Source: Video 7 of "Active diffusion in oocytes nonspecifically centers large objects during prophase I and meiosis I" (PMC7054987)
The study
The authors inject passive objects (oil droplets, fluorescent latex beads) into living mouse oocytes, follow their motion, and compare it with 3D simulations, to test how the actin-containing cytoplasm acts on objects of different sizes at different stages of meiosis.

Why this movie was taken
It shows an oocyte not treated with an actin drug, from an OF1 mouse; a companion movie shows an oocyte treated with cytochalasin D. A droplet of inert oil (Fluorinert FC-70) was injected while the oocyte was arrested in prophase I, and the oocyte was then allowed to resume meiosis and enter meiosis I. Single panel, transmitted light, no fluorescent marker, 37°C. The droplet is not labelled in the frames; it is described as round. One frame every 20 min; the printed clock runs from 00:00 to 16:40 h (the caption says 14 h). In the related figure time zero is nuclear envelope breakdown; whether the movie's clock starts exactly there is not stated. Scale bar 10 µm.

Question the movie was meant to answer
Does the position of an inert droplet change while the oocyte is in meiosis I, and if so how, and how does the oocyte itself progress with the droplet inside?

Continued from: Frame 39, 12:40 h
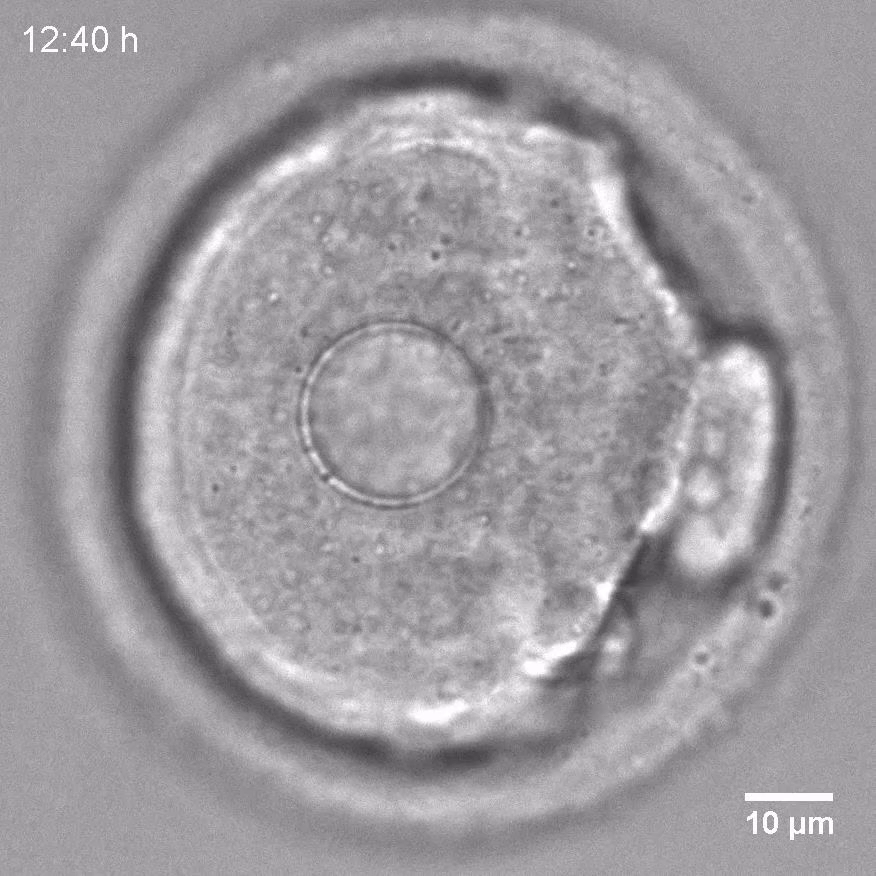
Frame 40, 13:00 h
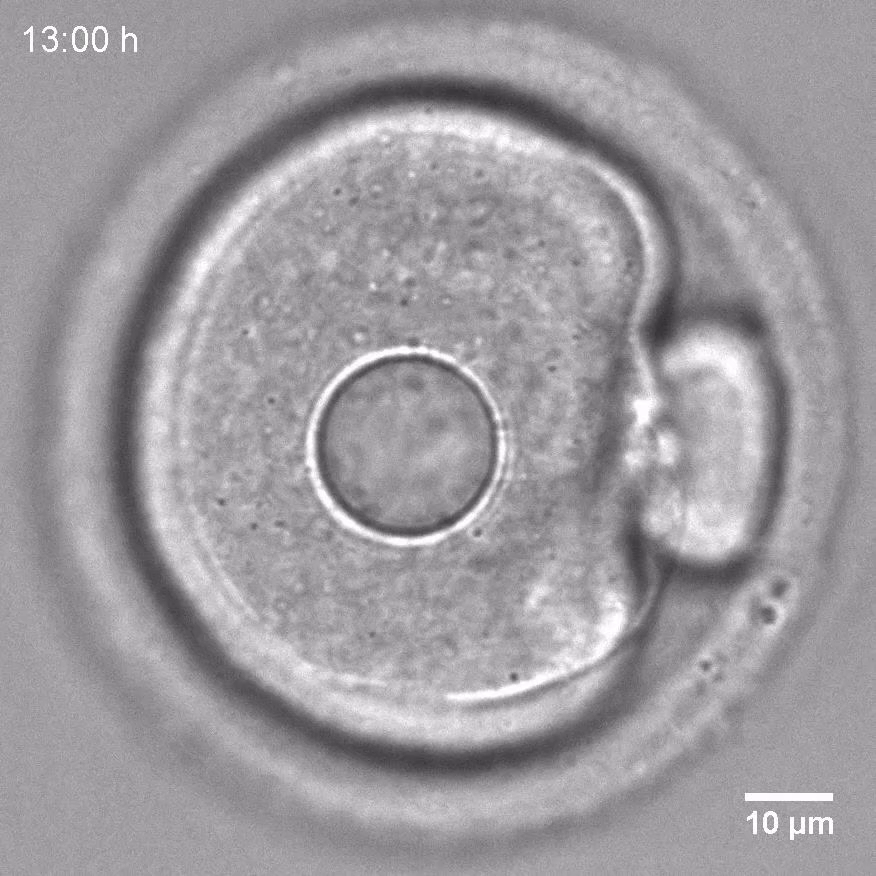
The oocyte is probably relaxing after expelling the polar body, as the strong cortical contraction around the division site eases. The ruffled flanks at 12:40 are now smooth, rounded shoulders, and the flank nearer the pale zone bulges out by about 2–3 µm. Between the shoulders, the cortex under the polar body sinks inward by roughly 4–5 µm, forming a saddle in which the now plumper polar body sits. Local tension left from the closing ring, or pressure from the zona on the polar body, could dent it. Bright specks at the interface may be folded membrane or small fragments, and whether a cytoplasmic bridge remains cannot be seen.

The droplet moves about 4 µm, mostly parallel to the interface and slightly back toward the polar body, ending roughly 3 µm off-centre. That resembles cytoplasm redistributing as the cell rounds up, possibly with slight rotation, more than active centring. Its rim contrast is now reversed compared with 12:20, with the far zona unchanged, so the interior is probably still shifting it in depth. The pale zone persists beside the bulging shoulder, away from the polar body, further weakening its spindle reading.

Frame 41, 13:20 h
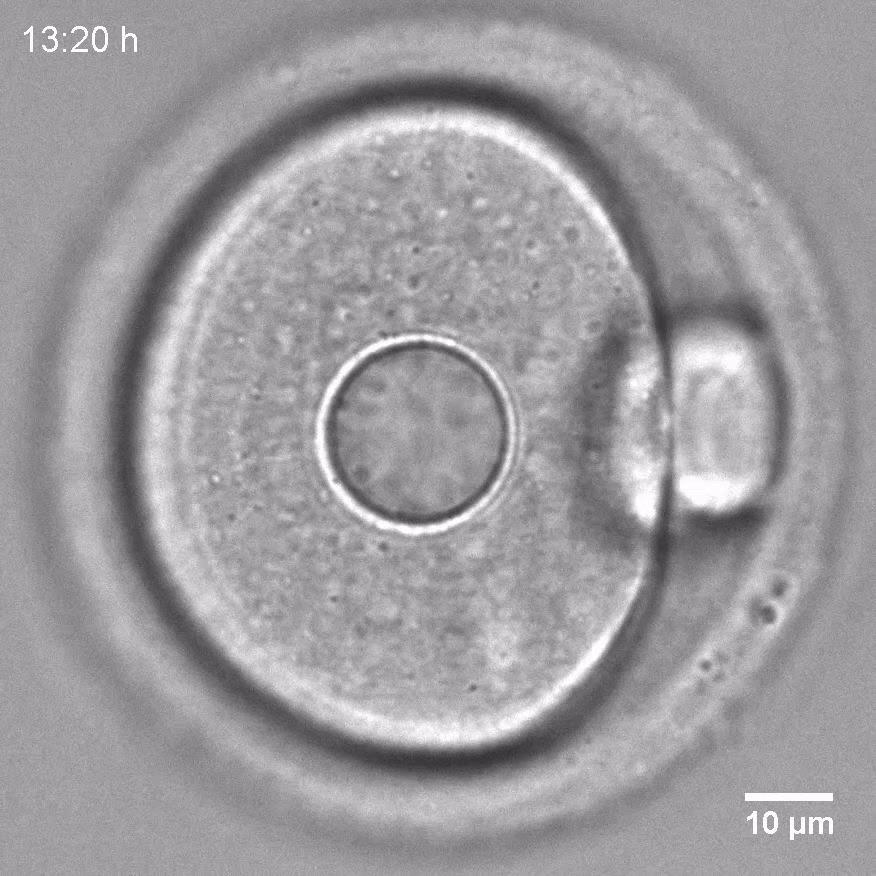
The oocyte and its polar body are both rounding up as the contraction of division dies away. The saddle beneath the polar body disappears: the oocyte's cortex there moves outward by about 3 µm while one shoulder draws back by about 4 µm, leaving a smooth, gently flattened edge. Falling actomyosin tension, with surface tension evening out the cell, would explain this. The interface specks are no longer distinct, so folded membrane now seems likelier than lasting fragments.

The polar body shortens along the interface to about 24 µm and seems to extend partly above or below the oocyte, because its bright, dark-rimmed outline continues across the oocyte's edge. A tilt or slight rotation could add to this, and whether a cytoplasmic bridge persists remains hidden.

The droplet moves about 2 µm, partly toward the polar body, and stays 2–3 µm off-centre. It probably follows cytoplasm refilling the dent, so this step is poor evidence for active centring. The pale zone is fainter, and no second spindle can be recognised.

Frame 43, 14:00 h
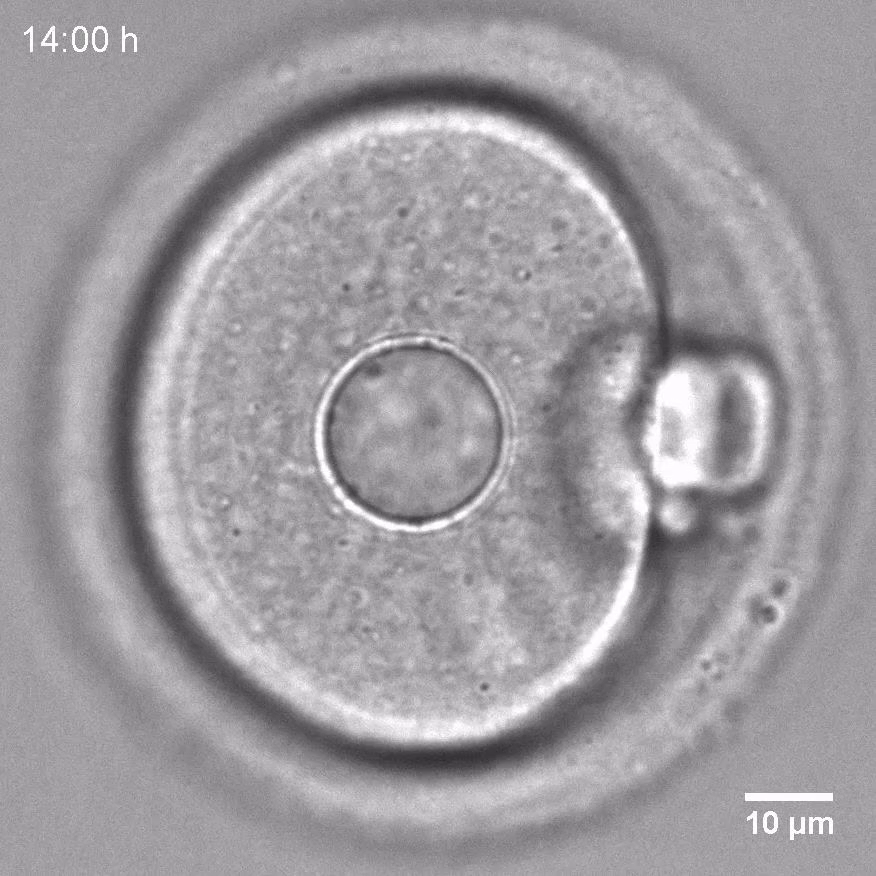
The polar body is compacting while the oocyte's own shape settles. It shortens along the interface from about 22 to 18 and then 15 µm, becoming nearly as wide as it is long. Continued cortical contraction and rounding after division probably drive this, though it may also be turning out of the focal plane. By 14:00 a round body about 4 µm wide sits at its corner, perhaps a membrane bleb or small fragment; polar bodies commonly bleb and fragment in other work.

The oocyte's cortex dips again by 2–3 µm where the polar body presses in, so the smoothing at 13:20 was not final. The dark-rimmed crescent over the oocyte is now longer than the polar body, so it is more likely a dented oocyte surface out of focus than polar body overlap, as I suggested earlier.

The droplet moves less than about 0.5 µm and stays roughly 2 µm off-centre, so the large displacements ended with the reshaping. No meiosis II spindle can be recognised.

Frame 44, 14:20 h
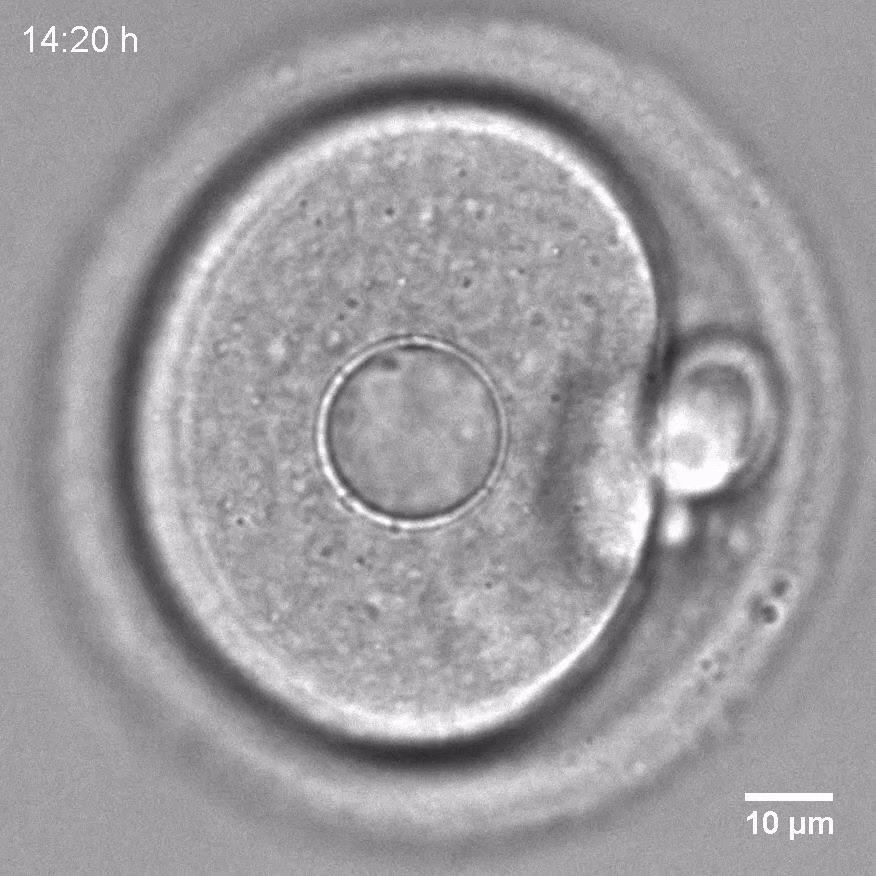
The polar body changes from blocky to a rounded oval, about 14 by 18 µm, as the oocyte's own outline stays almost constant. Falling cortical contraction after division, letting surface tension round the small cell, is the likely cause. Its slight lengthening means the steady compaction to 14:00 has not continued, so some of that shortening may have been the cell turning. The curved outline around its brighter part could be membrane at another depth. The small round body beside it persists, supporting a bleb or fragment, though whether it is attached cannot be seen.

The dent in the oocyte's edge becomes shallower, while the crescent behind it broadens and shifts about 2 µm along the cortex. This fits a surface still settling around a moving polar body; a meiosis II spindle cannot be identified there.

The droplet stays within about 0.5 µm, roughly 2 µm off-centre. Granules around it form a different pattern, so the cytoplasm may still be stirring without carrying the droplet anywhere, although a small focus change could also do this.

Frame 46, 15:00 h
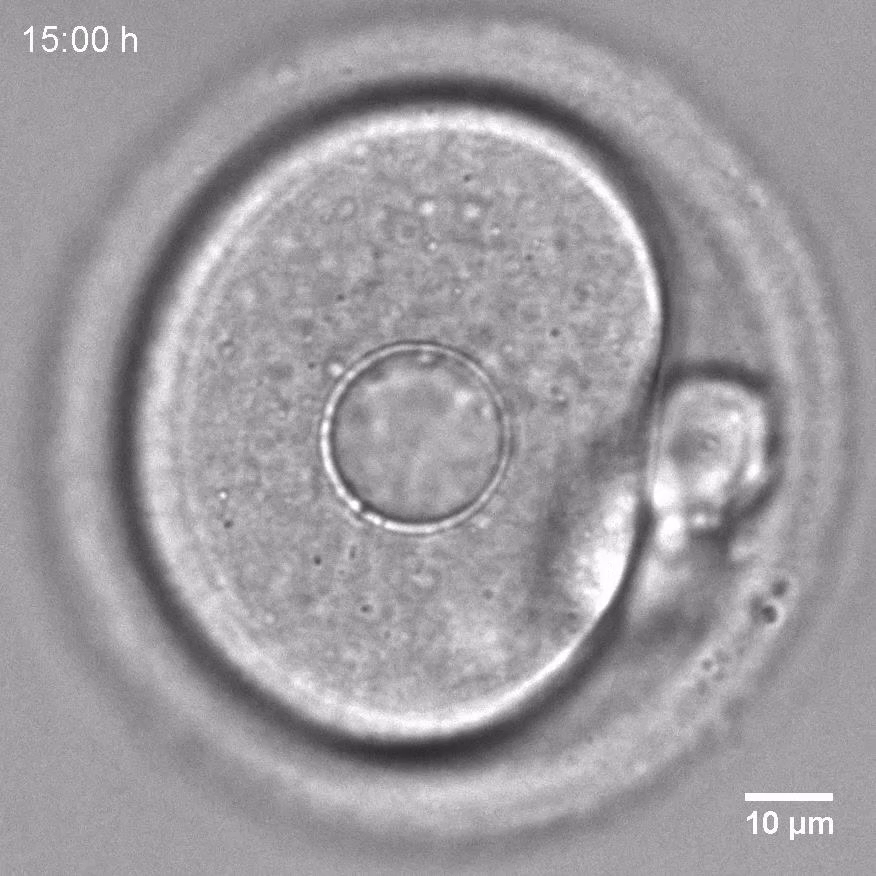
The polar body is still changing shape and position while the oocyte keeps nearly the same overall outline. It becomes blocky again by 14:40, so its rounding at 14:20 was temporary. By 15:00 its far end has shifted about 3–4 µm along the oocyte surface, but its near end has moved less. This suggests the small cell is reshaping or turning, not simply sliding. Residual cortical contraction could drive this, with the zona restricting its room.

The small round body stays nearly in place as the polar body closes in on it, and more tiny round bodies appear at that corner by 15:00. Blebbing or early fragmentation is likely, although refocusing could reveal them.

The crescent moves along the oocyte's cortex before the polar body does, and the adjoining edge then draws in by 1–2 µm. Local cortical reshaping probably contributes; no meiosis II spindle is identifiable.

The droplet shifts about 0.7 µm by 14:40, then barely moves, remaining 2–3 µm off-centre. The oocyte's interior is therefore little disturbed by changes at the division site.

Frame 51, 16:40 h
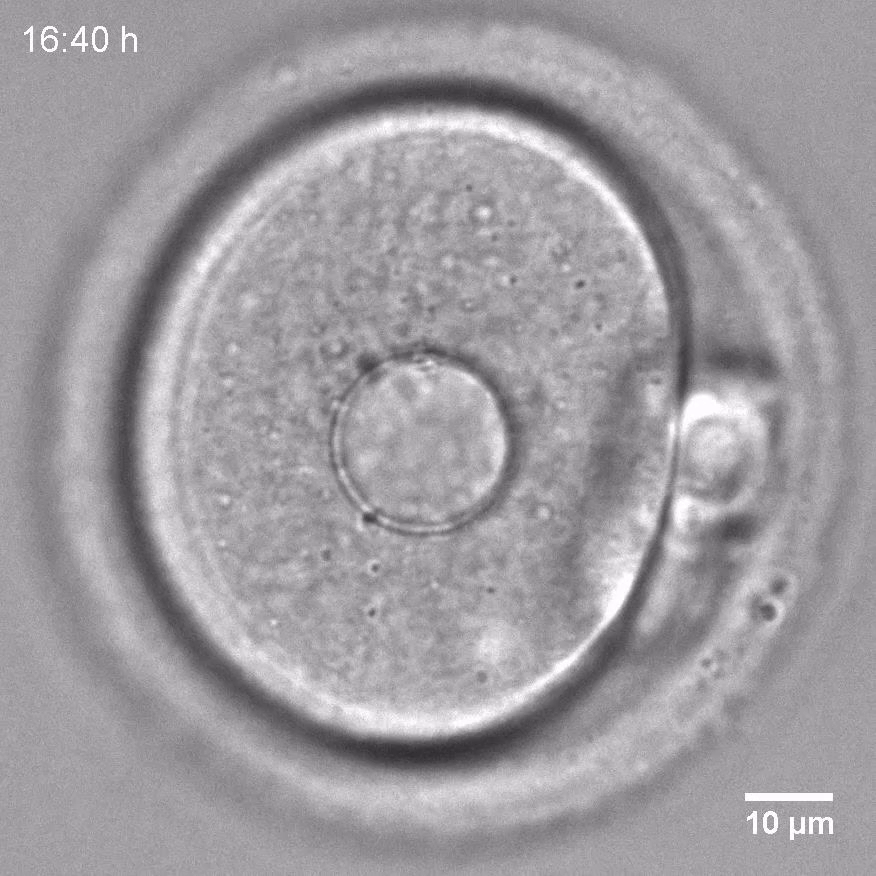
The oocyte's cortex relaxes outward and rounds up beside the polar body: its edge there advances about 2–3 µm, gradually, so the indrawing at 15:00 was temporary. Fading contraction with surface tension evening out the cell is the likely cause, though less pressure from the polar body could help.

The polar body never settles. It rounds up at 15:20, elongates along the oocyte by 15:40–16:00, then shortens, and by 16:40 shows a rounded inner body about 8 µm wide. Turning, blebbing or early fragmentation could explain this, with refocusing contributing. The crescent beneath it now follows more of the flattened cortex, but no meiosis II spindle is identifiable.

The droplet shifts by about 1 µm overall, ending 2–3 µm off-centre against 15 µm at the start. The reversed rim contrast it acquired at division fades, while the far zona looks unchanged, so the droplet is probably drifting slowly back in depth. Most of its approach preceded division, favouring a centring cytoplasm during meiosis I. In the companion cytochalasin D oocyte a droplet of similar size stays 15–17 µm off-centre over the same time, which supports a need for actin, though that is one oocyte against one. The oocyte still divided with the droplet inside.

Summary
In mouse oocytes, actin and myosin stir the cytoplasm. In other work on prophase I, a gradient of this activity centres the nucleus (PMC4725770). An inert droplet cannot move itself, so it reports forces from its surroundings. Here the cytoplasm carries the droplet in unevenly, from about 15 µm off-centre at 00:00 to 7 µm at 05:20 and 4 µm by 07:40. It then stays at about 3.5–5 µm, as expected if a centring bias has nearly balanced out. One outward step, at 10:00, comes with a shift of the whole oocyte and zona and may not be cytoplasmic.

At 12:20 the cortex flattens on one side, and by 12:40 the oocyte has released a first polar body. That reshaping displaces the droplet by several micrometres, probably with bulk cytoplasm. From 13:00 the cortex relaxes while the polar body keeps changing shape and perhaps fragments. The droplet ends 2–3 µm off-centre, inside the oocyte. No spindle was identified. A pale patch was considered, but it moved away from the cortex at 12:20, the polar body formed about 30 µm from it, and it persists at 16:40, so that reading is doubtful.

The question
The movie clearly shows the in-plane position changing: the droplet moves toward the middle during meiosis I. The frames at 00:00, 05:20 and 07:40 show most of the approach, hours before division, and 07:40–12:00 shows it hovering near the middle. The oocyte still progresses, dividing unequally by 12:40 and keeping the droplet, although completion of meiosis II arrest cannot be judged.

The mechanism is answered only partly. Directed, uneven motion fits active cytoplasmic centring. In the companion cytochalasin D oocyte, a droplet of similar size goes only from about 17 to 16 µm off-centre in 12 h, and no polar body forms. That supports a need for actin and makes passive sinking a weaker explanation. Still, each condition is one oocyte, actin is unlabelled and depth unmeasured, so actin-driven flow cannot be separated from a pressure gradient. Displacements at 12:20–13:20 accompany division and should not count as centring.

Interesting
1. The droplet starts on the side where the polar body later emerges and drifts away from it. Flow associated with spindle migration might contribute, or the shared side may be chance. Confidence is low. Injecting droplets at varied sites, with labelled chromosomes and tracked granules, would separate these.

2. The droplet's rim contrast reverses and its apparent width grows from about 17 to 21 µm between 12:20 and 13:00, then the contrast drifts back by 16:40, while the far zona looks the same throughout. Division probably shifted it in depth and it then slowly returned. Fluorinert is nearly twice as dense as water, so the return could be sinking, or the cytoplasm recovering its shape. Confidence is moderate to high for a depth change, low for sinking. Three-dimensional imaging, density-matched oil or an inverted chamber would test it.

3. The oocyte's cross-section shrinks by about 11% by 05:20 and 18% by 12:00, widening the gap beneath the zona, then partly recovers at 12:20. The cytochalasin D oocyte shrinks less, about 8% in 12 h, and the prophase-arrested oocyte shrinks too, so neither intact actin nor meiosis I is required. Volume loss, as mouse oocytes detach from the zona (PMC5429605), could explain it, as could flattening or refocusing; the rebound at 12:20 suggests that part of it is shape. Confidence is moderate. Volume measurement with a membrane dye, with and without altered osmolarity, would test it.

